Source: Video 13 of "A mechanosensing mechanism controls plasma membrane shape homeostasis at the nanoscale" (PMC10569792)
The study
The authors grow fibroblasts on a fibronectin-coated elastic PDMS sheet, stretch the sheet equally in all directions by 5% for about 3 min, then release it, which compresses the cells. They follow the plasma membrane by live fluorescence imaging and test the role of membrane-binding proteins and actin regulators, using mutants and inhibitors.

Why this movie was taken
It belongs to a set of inhibitor tests. The cell is a mouse embryonic fibroblast from an IRSp53-null line with IRSp53 put back (IRSp53-/-R), treated with 10 µM para-nitroblebbistatin, a myosin II inhibitor. Grey shows EGFP fused to a neuromodulin membrane-targeting sequence; analysis avoided areas with visible internal membranes. Left: whole cell, scale bar 20 µm. Right: magnified view of the red box. Printed labels give the phase (first frame "Relaxed", last "Release"); the clock runs from 00:00 to 09:00 min. Widefield, 60x water-dipping objective; the methods state one image every 3 s.

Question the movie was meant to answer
With myosin II inhibited, how does the plasma membrane look before, during and after stretch, and how does it change over time after release?

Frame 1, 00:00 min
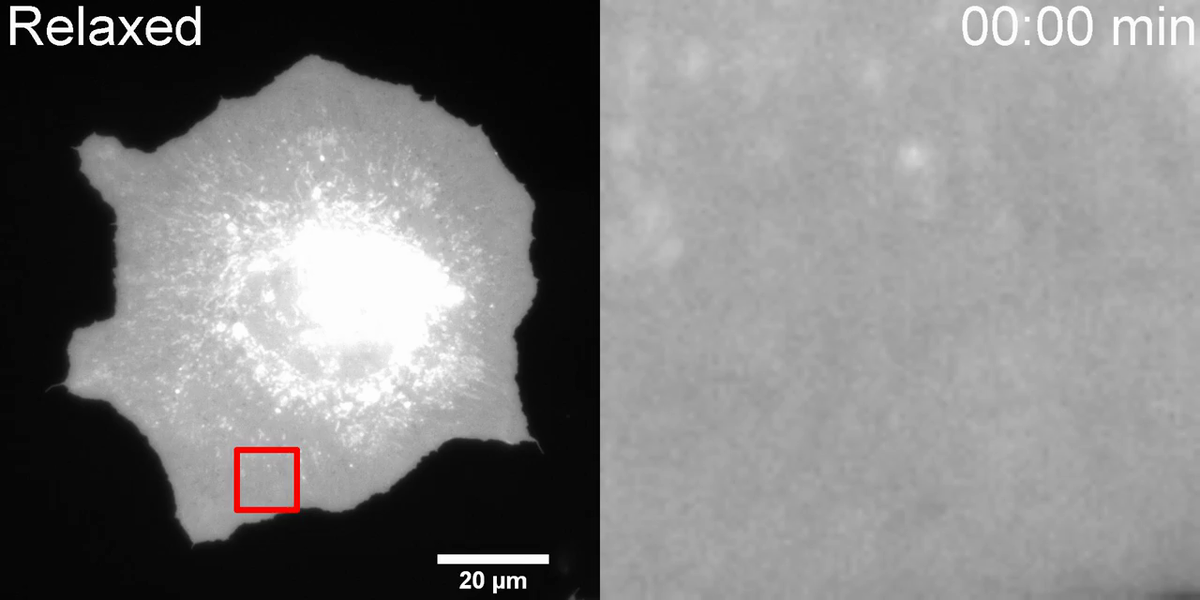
The system is the plasma membrane of a spread fibroblast, held by adhesions to fibronectin and coupled underneath to a thin actin cortex. A lipid bilayer tolerates only a few percent of area strain before rupture, so a stretched cell must draw on membrane reserves such as small folds, and a released cell must put the surplus somewhere. In earlier work on mouse embryonic fibroblasts, releasing a 6% stretch left bud-like membrane reservoirs that formed passively and were resorbed within about 2 min by an actin- and ATP-dependent process (PMC4490354). IRSp53 senses membrane curvature in vitro (PMC4634128), and its part in that recovery is what this study tests. IRSp53 is restored here while para-nitroblebbistatin blocks myosin II, so the test is whether recovery needs contractile force.

At rest, the cell is broad and flat, with concave edges between pointed corners, some ending in thin fibres, which suggests it remains anchored there despite the drug. The EGFP-neuromodulin tag, lipid-anchored by palmitoylation, fills the thin periphery almost evenly, so the membrane is smooth at this resolution. The dense perinuclear mass and radiating puncta and tubules are probably Golgi and endosomal membranes carrying the same tag. In the magnified region only a few faint, blurred spots appear, mostly on the side facing the cell centre; these are probably vesicles and give the baseline against which release-induced structures must be judged.

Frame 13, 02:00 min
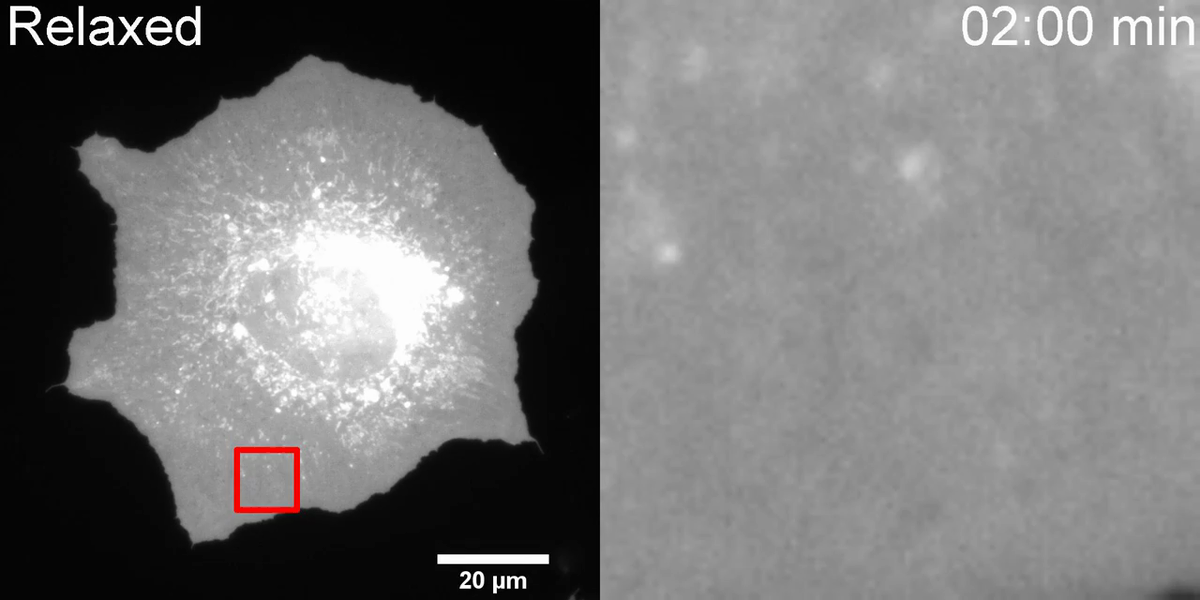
The unstretched plasma membrane holds a steady state: over two minutes the fibroblast keeps its pointed corners, concave edges and thin retraction-fibre-like tip almost unchanged, so its adhesions and remaining actin network, probably with membrane tension, maintain the spread shape while myosin II is inhibited. The thin periphery remains smooth, with no new field of bright spots. Structures that appear after release can therefore be set against a quiet baseline, rather than attributed to ongoing drug-induced ruffling or blebbing.

Inside, the tubules and puncta around the nucleus rearrange slightly, consistent with continuing membrane traffic, which can run along microtubules without myosin II. In the magnified region, the same few spots stay close to their places; one on the side nearer the neighbouring corner becomes sharper, probably a vesicle coming into focus. The nuclear outline emerges as the saturated perinuclear signal fades, which bleaching or a small focus shift could explain without loss of Golgi membrane.

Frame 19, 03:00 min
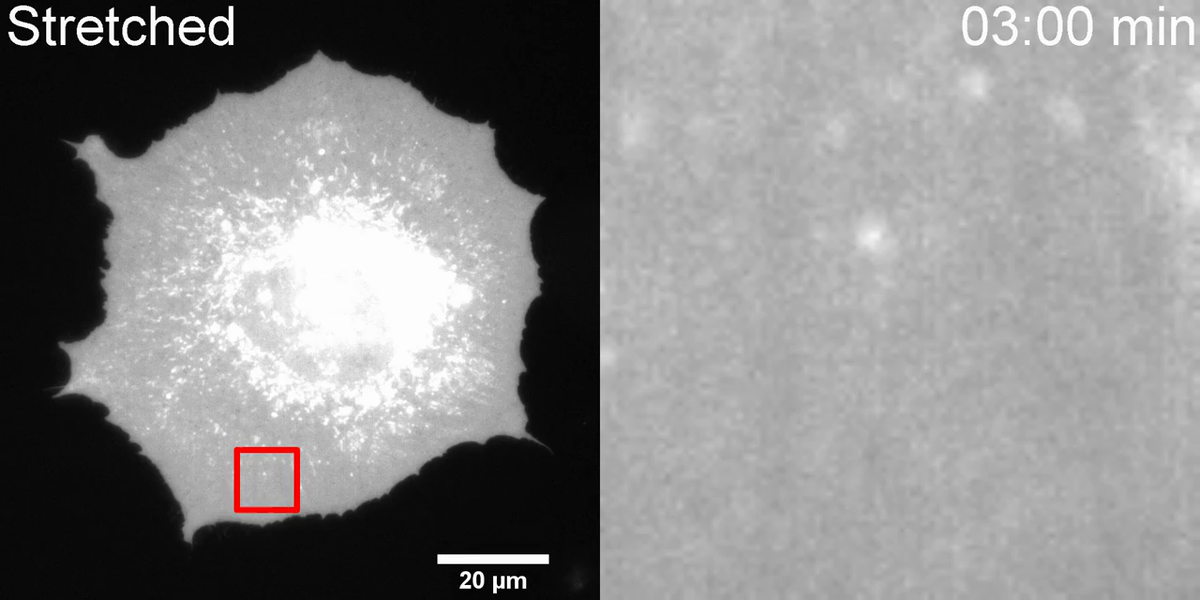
The stretch pulls the fibroblast outward through its adhesions, but the thin margin does not follow everywhere. Internal membranes spread by 5-6% along each axis, about 11% in area, so the strain does reach the cell body. The cell outline grows by less than 2%, because the free edge slips back relative to the stretched sheet by about 1.5 µm on average. Most of this loss is at the blunt lobes and corners, which are drawn in and left as narrow points; the straighter, concave edges between them are carried outward with the sheet and become finely scalloped. Those stretches may be better anchored. High membrane tension may also oppose actin-driven protrusion, letting unanchored edge retract, and with myosin II inhibited the pull on it probably comes from passive load on the actin network and membrane.

The magnified membrane stays smooth, with no tears or new bud-like structures. Edge retraction removes much of the demand for extra membrane, and folds below this resolution probably supply the rest; in other mouse fibroblasts a 6% stretch flattened ruffles without tearing the membrane (PMC4490354). The spots shift largely because the stretched cell moves under a fixed box: the clearest one is the same vesicle-like spot seen at rest, carried with the sheet.

The whole cell brightens and perinuclear signal saturates again, so the earlier fading was more likely focus or display scaling than bleaching.

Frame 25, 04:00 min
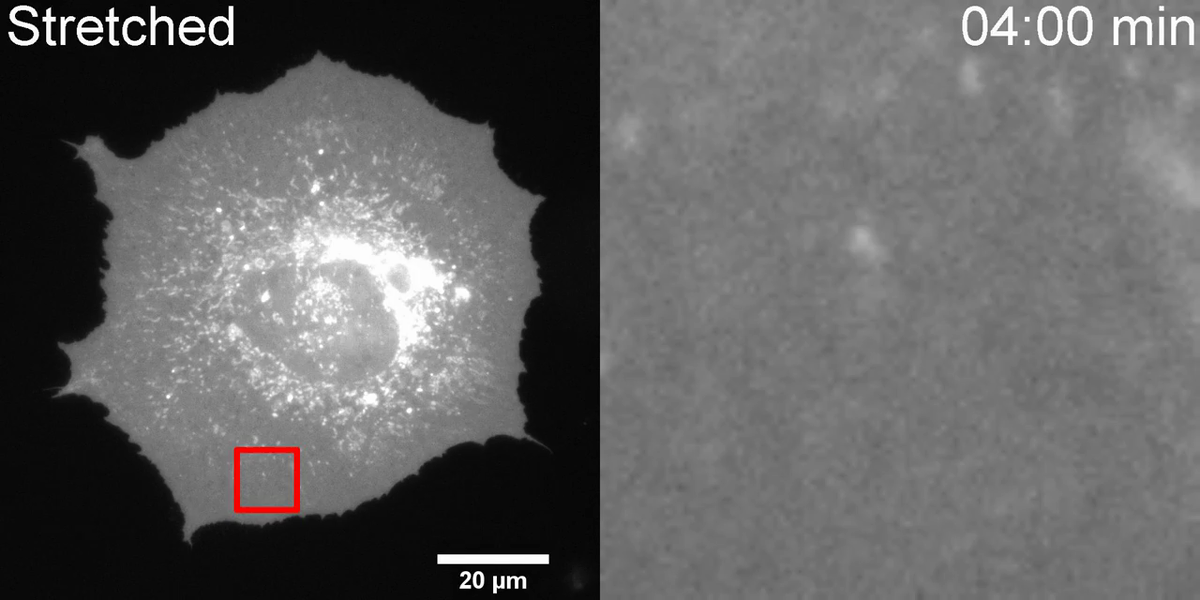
The stretched fibroblast has reached a mechanical hold: its corners, retraction-fibre-like tips and the scalloped arcs between them keep almost the same positions for a minute, and the area of the cell stays constant. Most of the shape change therefore came early, and the adhesions now carry the load without visibly slipping or tearing free. With myosin II inhibited, passive resistance from the actin network and membrane is probably enough to balance the pull. The edge does not re-advance, which fits tension still opposing protrusion, though a minute may be too short to see it.

The magnified membrane stays smooth, so the cell shows no resolvable folds or buds while extended. The same few spots persist with small shifts, like the puncta and tubules further in, probably vesicles still moving.

The periphery and perinuclear membranes dim together, exposing the nucleus, so this is not selective membrane loss. The periphery loses about a third of its brightness in one minute, against about 6% per minute at rest, so ordinary imaging bleach cannot explain it alone; extra light exposure or a display change probably contributes.

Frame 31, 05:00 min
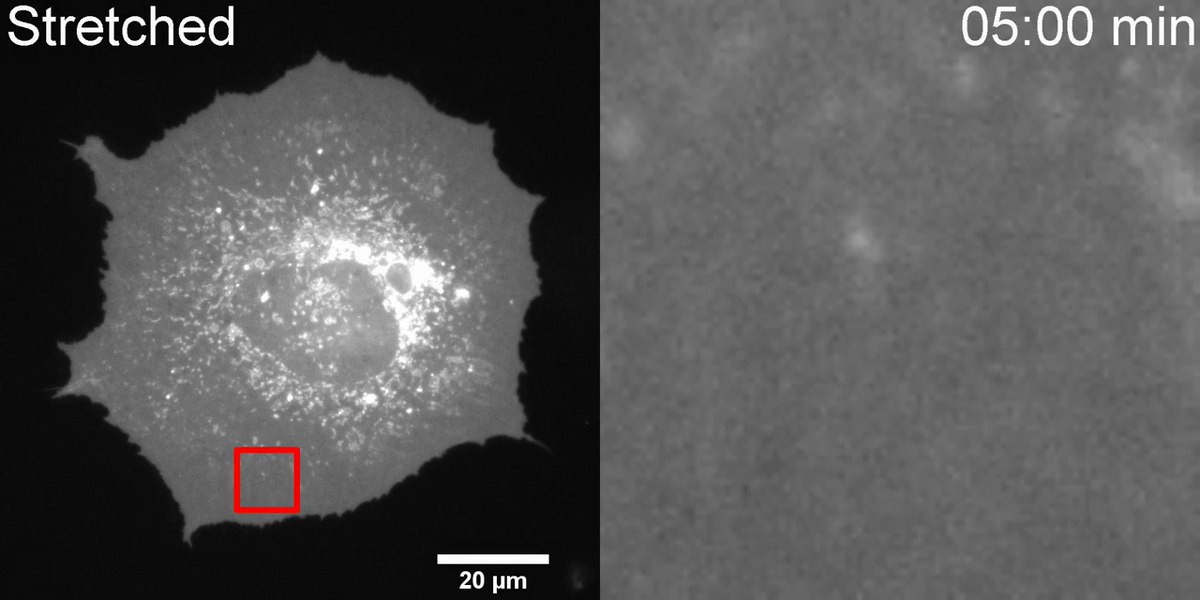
The fibroblast still holds its stretched shape without any visible relaxation: corners, thin retraction-fibre-like tips and nearly every scallop of the free edge match those of a minute ago. Two minutes of stable hold strengthens the case that adhesions and passive resistance of the actin network and membrane can bear this load with myosin II inhibited. The edge still does not re-advance.

The magnified membrane remains smooth. The same few spots persist with small shifts, so the cell enters release with no resolvable buds. Any adjustment to the larger area, such as vesicle fusion or slow tension relaxation, is not visible here; if it has occurred, it would leave more surplus membrane to store after release.

Around the nucleus, puncta and tubules rearrange modestly, consistent with continuing traffic. The tag dims again across periphery and interior, by only about an eighth this time, as bleaching could. This makes tag-poor round bodies beside the nucleus clearer, possibly vacuoles; the larger was already visible a minute ago, so they have not just formed.

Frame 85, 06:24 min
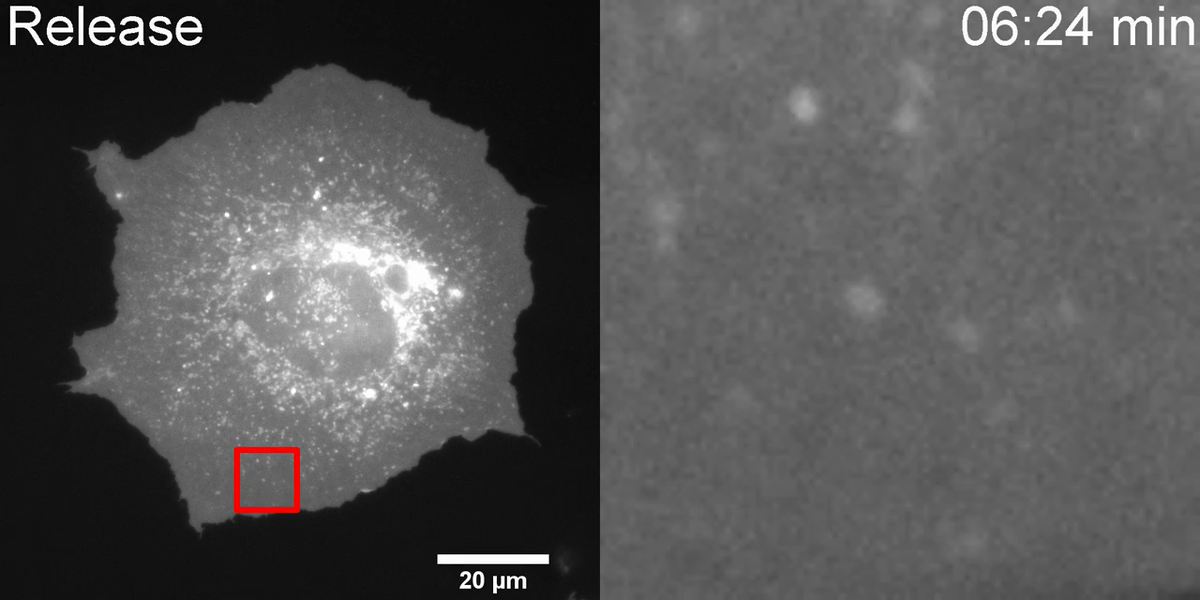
Release slackens the plasma membrane faster than the cell can absorb the surplus, so the fibroblast stores it as bud-like evaginations. By 06:00 the cell body has returned close to its resting size, and about 150 bright spots dot the formerly smooth periphery, including several in the magnified region where nothing lay under stretch. Locally folded membrane probably concentrates the tag. Their onset falls in the unimaged minute before 06:00, so the movie does not show how fast they form; in other fibroblasts such reservoirs form passively and almost instantly (PMC4490354).

Recovery starts at once. Within 24 s about two-thirds of the peripheral spots fall below detection and others shrink nearly in place, some much faster than others, while the surrounding membrane dims by only about 5%, so bleaching alone cannot explain the loss. The first release image is slightly defocused, but fading continues once the margin is sharp. Buds are probably flattening back into the surface, perhaps by actin polymerisation, and early recovery apparently proceeds despite myosin II inhibition.

Because the edge had slipped back during stretch, release leaves the outline about 7% smaller than at rest. The edge now re-advances nearly all round, filling scallops and swelling into rounded lobes, and regains almost 3% in area by 06:24. This fits relief of tension that had opposed protrusion, and such spreading could take up part of the surplus membrane.

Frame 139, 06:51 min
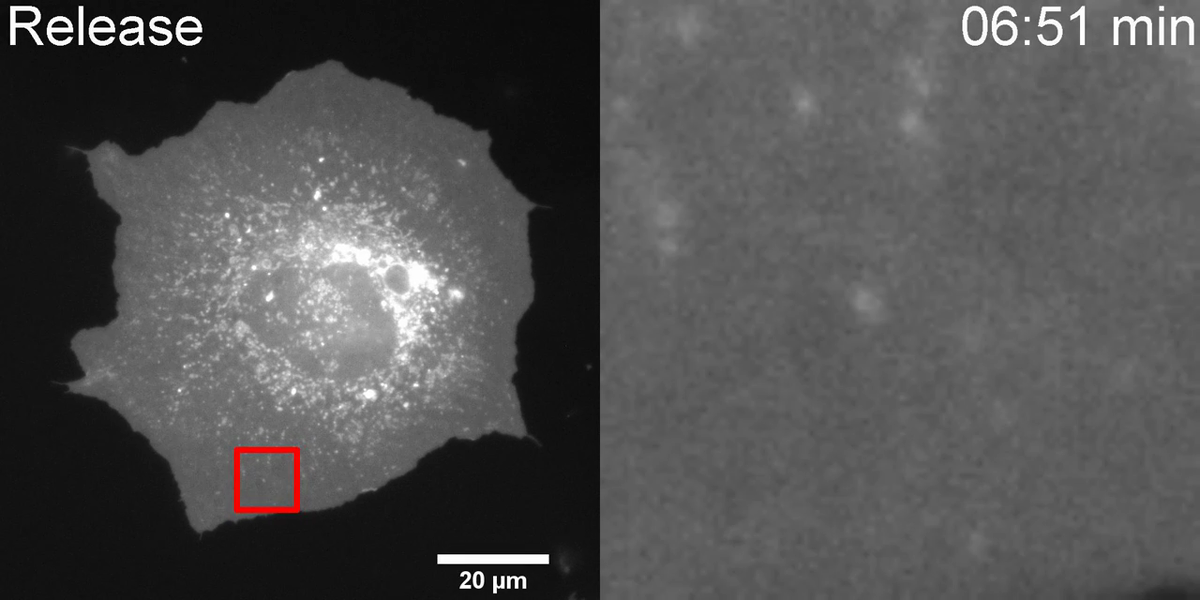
The fibroblast keeps flattening its release-induced buds, but more gradually and unevenly than in the first seconds. In the magnified membrane, the brightest spot shrinks and dims steadily in place to about half its contrast, while two weaker ones nearer the free edge fade to or toward background. Shrinking without moving away fits resorption into the surface better than vesicle transport, though collapse and pinching off cannot be told apart here. The surrounding membrane dims little, so bleaching is too small to explain the loss. The central spot remains, only slightly weaker; nothing lay at its place under stretch, so it is probably a slow bud. Of the pair toward the cell interior, the member nearer the free edge was already present at rest and under stretch, which marks it as a vesicle or other internal membrane. Removal of individual buds therefore continues with myosin II inhibited, perhaps through actin polymerisation, although this movie does not show actin.

The margin keeps advancing at about half its earlier pace, adding a little over 1% to the cell's area. The gain is local as well as slower: the lobe opposite the magnified region sharpens into a blunt corner with straighter sides, while lamella fills in around the corner nearest that region. Spreading could therefore still absorb some surplus membrane, though it is slowing together with bud loss.

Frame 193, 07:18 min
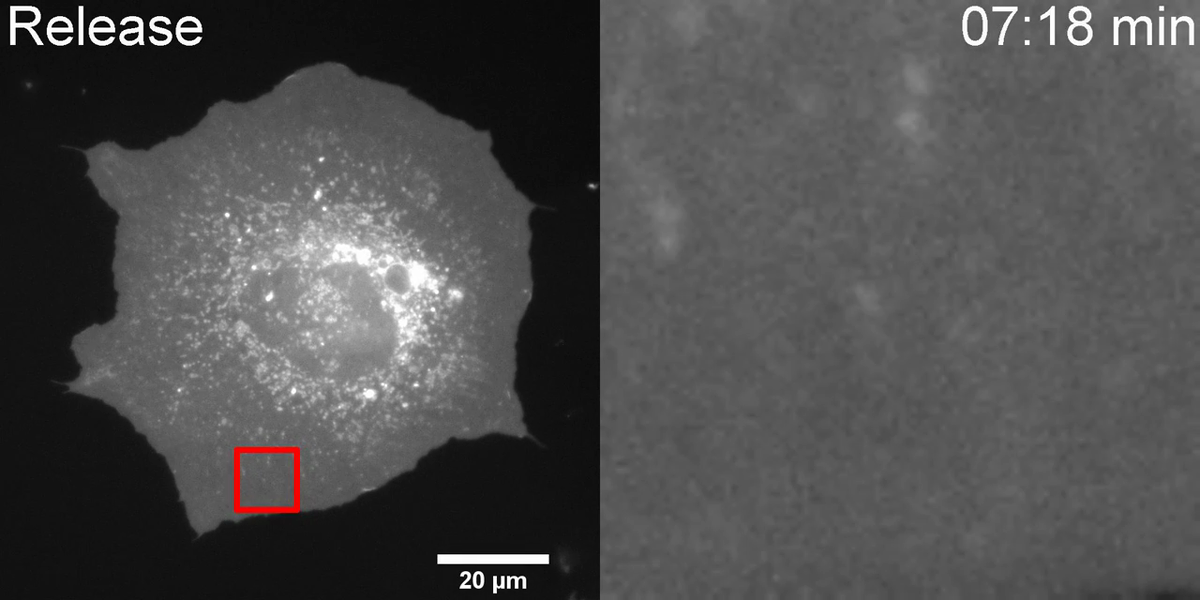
The fibroblast is now clearing slower buds one at a time, each on its own schedule. In the magnified membrane, the spot beside the inner cluster fades progressively to near background. The central spot holds its brightness for about 12-15 s, then begins to fade without moving away, and by 07:18 it has lost about a third of its contrast but is still distinct. The paired spots toward the cell interior stay as bright as before, so neither bleaching nor general defocus explains the selective fading.

Such staggered timing suggests local control, perhaps by when actin polymerisation engages each bud, rather than a cell-wide tension change that should flatten them together. The outline adds only about 0.4% in area, so bud loss now continues almost without spreading. Recovery thus proceeds further with myosin II inhibited, though its speed needs comparison with untreated cells.

A tag-rich rim begins to brighten from about 07:00 along the blunt apex of the margin opposite the magnified region. It is probably a small ruffle or folded edge, where two layers of membrane overlap.

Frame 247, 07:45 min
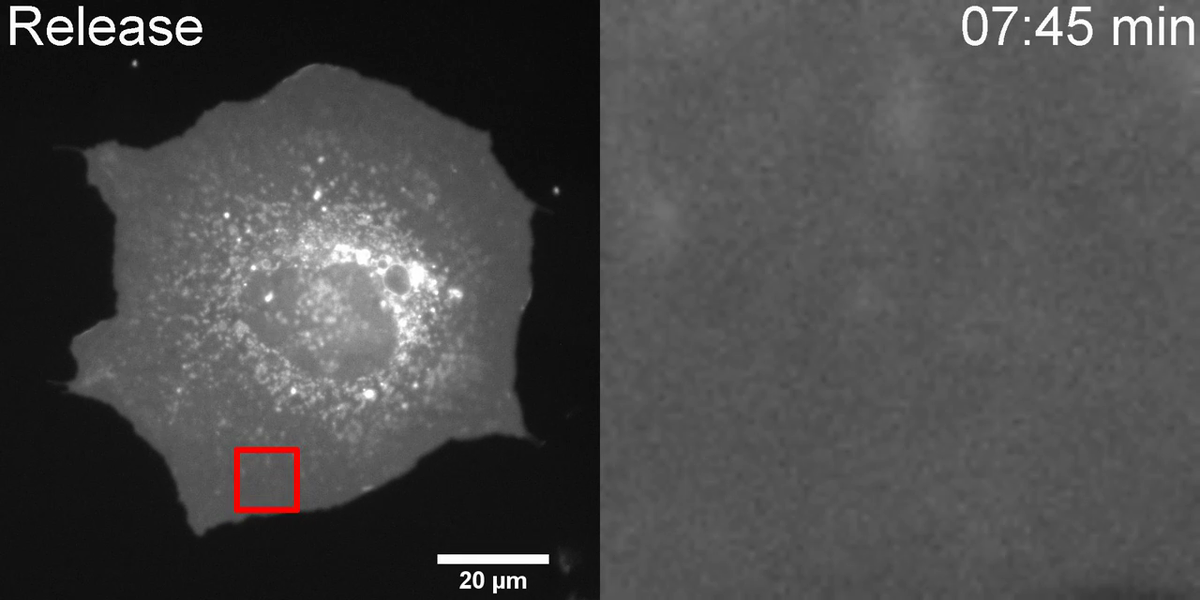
The fibroblast's peripheral membrane is now nearly as smooth as before stretch, about 1 min 45 s after the buds appeared, but the last step of this recovery is hard to read. In the magnified region, the paired spots toward the cell interior, the cluster beside them and the central remnant all weaken together. The pair and the cluster also broaden into diffuse patches, while puncta around the nucleus soften too. Buds flattening individually should not blur internal membranes, so a small focus drift probably explains much of this change, and the pair and cluster may still be there slightly out of focus.

The central remnant stays in place and is still distinct at 07:30, then loses almost half its contrast. Because one of the paired spots, already present before release, weakens by a similar share, this fading cannot yet be credited to resorption. No new buds form, and the corners and free edge hold almost still, so the cell shows no renewed field of buds and no appreciable spreading. The rim along the margin's apex persists as a thin line. Near-complete recovery therefore seems possible with myosin II inhibited.

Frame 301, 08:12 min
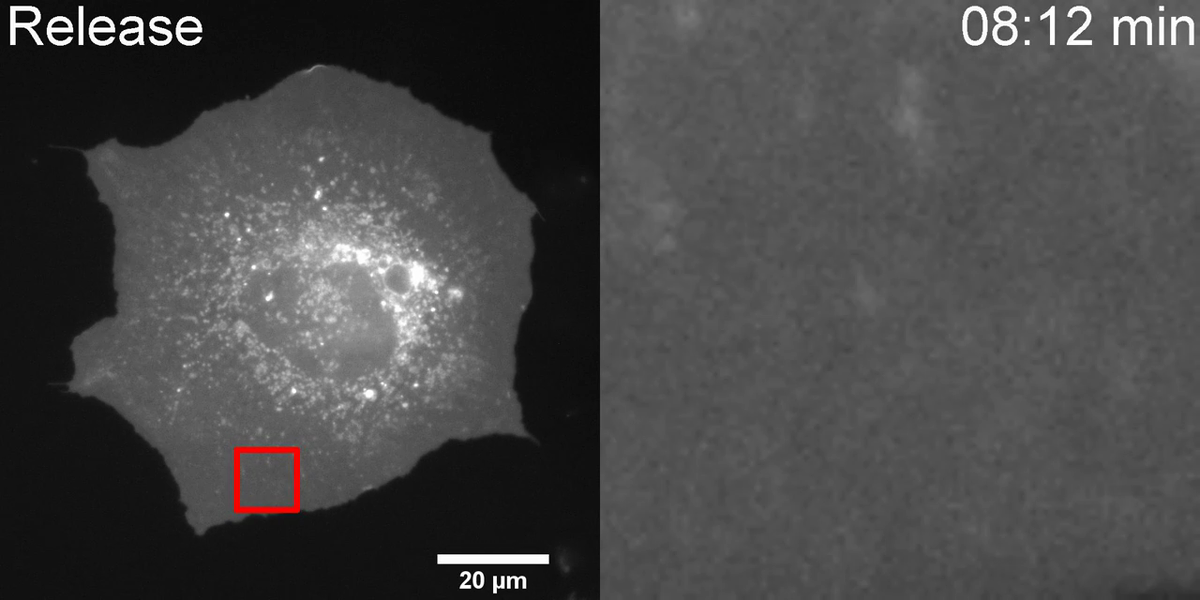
The fibroblast has reached a near-resting state about two minutes after the buds appeared, with its peripheral membrane largely smooth and its corners and free edge almost still. The residual spots do not fade steadily in this interval. In the magnified membrane, the pair and the cluster toward the cell interior blur and then sharpen in place, and both are clearer at 08:06 than at 07:45. Reversals within seconds fit focus drift, so these structures persisted.

The central remnant also returns faintly at the same place, but only to about half the contrast it had at 07:30, whereas the spot in the pair that predates release regains nearly all of its own. The central spot has therefore truly lost membrane, leaving a small bud remnant or a small vesicle pinched from it. With no new field of spots, recovery with myosin II inhibited looks extensive but not demonstrably complete.

The active site is now the margin. Along the blunt apex opposite the magnified region, the tag-rich rim thickens and by 08:12 is about 1.7 times as bright as the membrane behind it, while the edge there stays nearly in place. This is probably a ruffle or an edge folding back, so the cell still gathers membrane locally.

